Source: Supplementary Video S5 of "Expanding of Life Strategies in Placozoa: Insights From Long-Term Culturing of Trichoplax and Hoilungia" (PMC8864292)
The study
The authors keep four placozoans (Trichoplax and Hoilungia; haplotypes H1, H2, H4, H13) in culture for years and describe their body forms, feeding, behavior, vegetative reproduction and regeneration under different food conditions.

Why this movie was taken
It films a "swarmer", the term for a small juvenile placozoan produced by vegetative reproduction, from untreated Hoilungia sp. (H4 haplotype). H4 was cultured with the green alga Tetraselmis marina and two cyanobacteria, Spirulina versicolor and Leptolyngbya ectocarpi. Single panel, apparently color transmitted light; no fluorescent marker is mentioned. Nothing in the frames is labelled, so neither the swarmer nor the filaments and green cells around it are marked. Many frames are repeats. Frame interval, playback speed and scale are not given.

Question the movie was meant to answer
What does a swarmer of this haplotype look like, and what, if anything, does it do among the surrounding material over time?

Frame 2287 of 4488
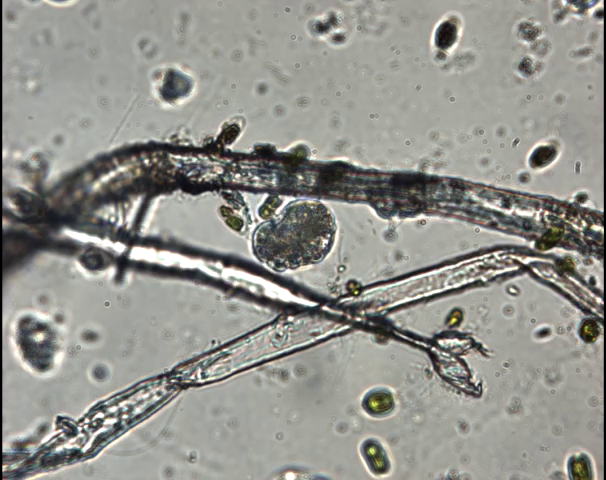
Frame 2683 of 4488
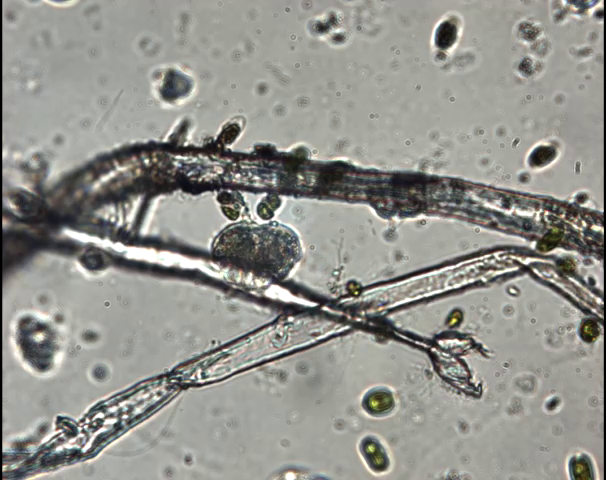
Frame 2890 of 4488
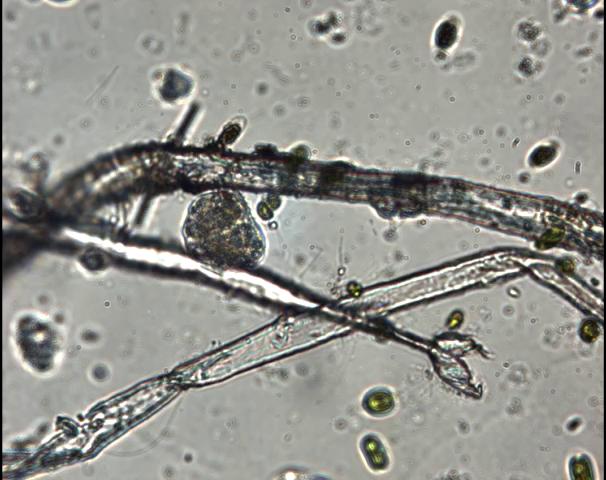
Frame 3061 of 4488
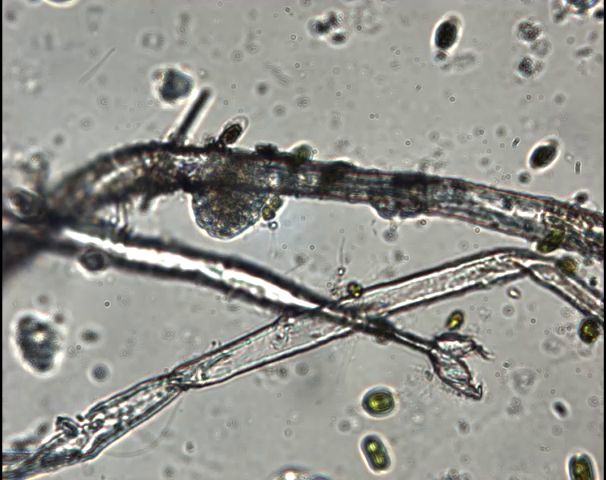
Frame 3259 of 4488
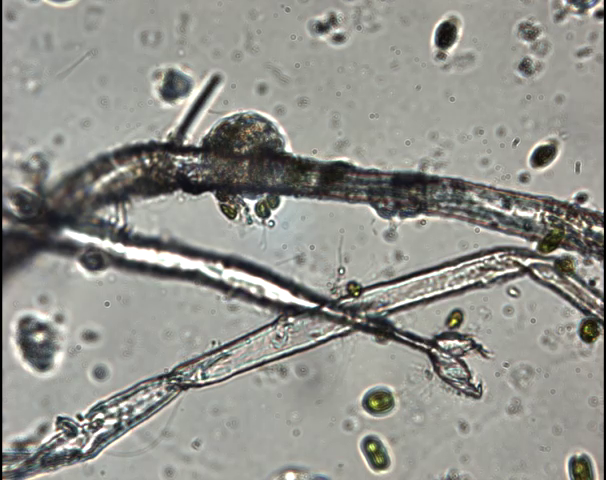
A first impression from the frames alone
Lasting change from a notched, contractile body to a larger, nearly circular gliding one: possible opening or flattening of the swarmer. Frames show a compact, repeatedly notched body until about 2683. The notch opens near 2729, a lobe stretches out at 2890, and from about 3458 the body is nearly circular, with a larger outline and well-spread granules, through repeated crossings. Published descriptions of some Trichoplax swarmers have the lower epithelium lining an internal cavity that later opens as the animal settles and flattens. The early notch could be such a fold or opening, and the sequence a live juvenile transition instead of one more relaxation. The earlier notes treat the notch only as local contraction. The cavity is inference, since no layers are resolved.

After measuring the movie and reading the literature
Young placozoan rounds up, but not permanently
A tiny juvenile placozoan had already switched back and forth between a compact, dented shape and a wider, round one before it rounded up for the rest of the film, so the rounding looks like ordinary reversible body movement and not a one-way step of growing up.

What is missing comes first. No optical section, layer stain or time scale exists for this movie, so the inner structure of the swarmer cannot be tested. What can be tested is whether the change goes only one way, and that test came out against the proposal.

A swarmer is a very small juvenile that placozoans bud off. Here one sits between filaments beside a few algal cells. The first reader saw it pass from a notched, compact body to a larger circular one and suggested a hollow juvenile opening as it settles.

The end states are real: about 3900 square pixels and axis ratio 0.78 at frames 2280-2570, against about 5980 and 0.94 at 4100-4240. The scale is fixed, and the round form lasts to the end of the file.

But the same animal had already spread and contracted at least twice: about 3960 at the start, 5050 at 560-700, 4260 at 897, 5320 at 1100-1600, 4150 with a notch at 1700-1800, and 3900 at 2280-2570 (pictures). A second H4 swarmer, in Video6, goes from elongated to round, to curled, and back to round. So 2 of 2 H4 swarmers reverse. In both, the interior is darker when compact and lighter when spread (correlations 0.81 and 0.77). This fits thickening or folding; tilt may add to it.

Some measurements speak for the first reader. The last round phase is the longest, about 1200 file frames without return, about 12% larger than the earlier plateau, and it survives renewed contact with algae. A modest lasting loosening is therefore possible, although early peak areas overlap and brightness is no different from earlier round spells.

The trigger is not known. I first linked compactness to algae. Counting in Video6 weakened this: only 1 of 3 contacts went with curling, and the main animal is often round while touching algae. Feeding is not shown.

The authors describe swarmers as solid, without a recognised cavity, and Figure 5 shows both round and indented H4 swarmers. The paper does show a true flattening into a disk, over 24 hours, but from hollow spheres of another haplotype (Supplementary Figure S4). Adult Trichoplax are already known to change shape and fold while gliding, and to form deep folds when feeding, and to cycle their area when feeding.

What is left as new is small: reversible shape change in two H4 swarmers. The opening of a cavity is not supported, though only sectioning could rule it out.

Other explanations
1) One-time opening of an internal cavity as the swarmer settles (the proposal): about 3%. For: long final round phase. Against: earlier reversals, Video6 return, no cavity visible, and the authors' Video S14 legend calls the swarmer solid with no recognised cavity. The deciding test (optical sections) cannot be run, so it is unlikely, not disproved.
2) A lasting loosening without any cavity, on top of reversible cycles: about 10%. For: about 1200 frames without return, survives new algal contact, area about 12% higher. Against: overlap of peak areas, same brightness as earlier round spells.
3) Tilt or bowl-like folding instead of contraction: about 30% as a contributor. For: refractile granules lie along one edge in compact frames (1721, 2289). Brightness cannot separate this.
4) Passive denting by algae or squeezing between filaments: about 15% as a contributor. For: notch faces the algal pair (1649-1817, 2289, 2561). Against: Video6 frame 49 is compact in open water, and algal contact often leaves the outline round.
5) Segmentation, focus or scale artefact: under 5%.

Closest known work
PMC4558020 (opened, passages), nearest: without food Trichoplax glide, rotate, change overall shape and fold; edge invaginations are folds; deep ventral folds form after algae lyse. Same: reversible folding and shape change in a gliding placozoan. Different: large flat adults. Left as new: only that two H4 swarmers do it too.
PMC10133484 (opened, passages): adult feeding cycles of about 10-20 min with area rising, then contraction before moving on. Same: area cycles. Different: adults, known timing; phase relation to feeding not testable here.
PMC8864292 (source, opened): sphere recovery in Supplementary Figure S4, a true flattening transition over hours in another structure.
PMC3098260 (opened, passages): names swarmers as buds; its hollow sphere is a brood chamber. PMC11751234 (opened): no match.
Thiemann and Ruthmann 1988-1991 were seen only as citations, so the cavity account was not checked at source.

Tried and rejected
My own first reading, compact beside algae and spread when gliding, was dropped after counting contacts in Video6 (1 of 3) and seeing round frames in contact in the main movie. Background-difference, motion-difference and threshold segmentations failed. Seeded edge fits replaced them; in a check fits at about 1153-1249 touch the image edge and those after about 2785 lost the animal, and both are ignored. Contour solidity was too smooth to measure notch depth. The largest frame jumps (329, 3633-3649) leave scene and scale unchanged; their cause was not determined. Searches found no open paper on swarmer opening.

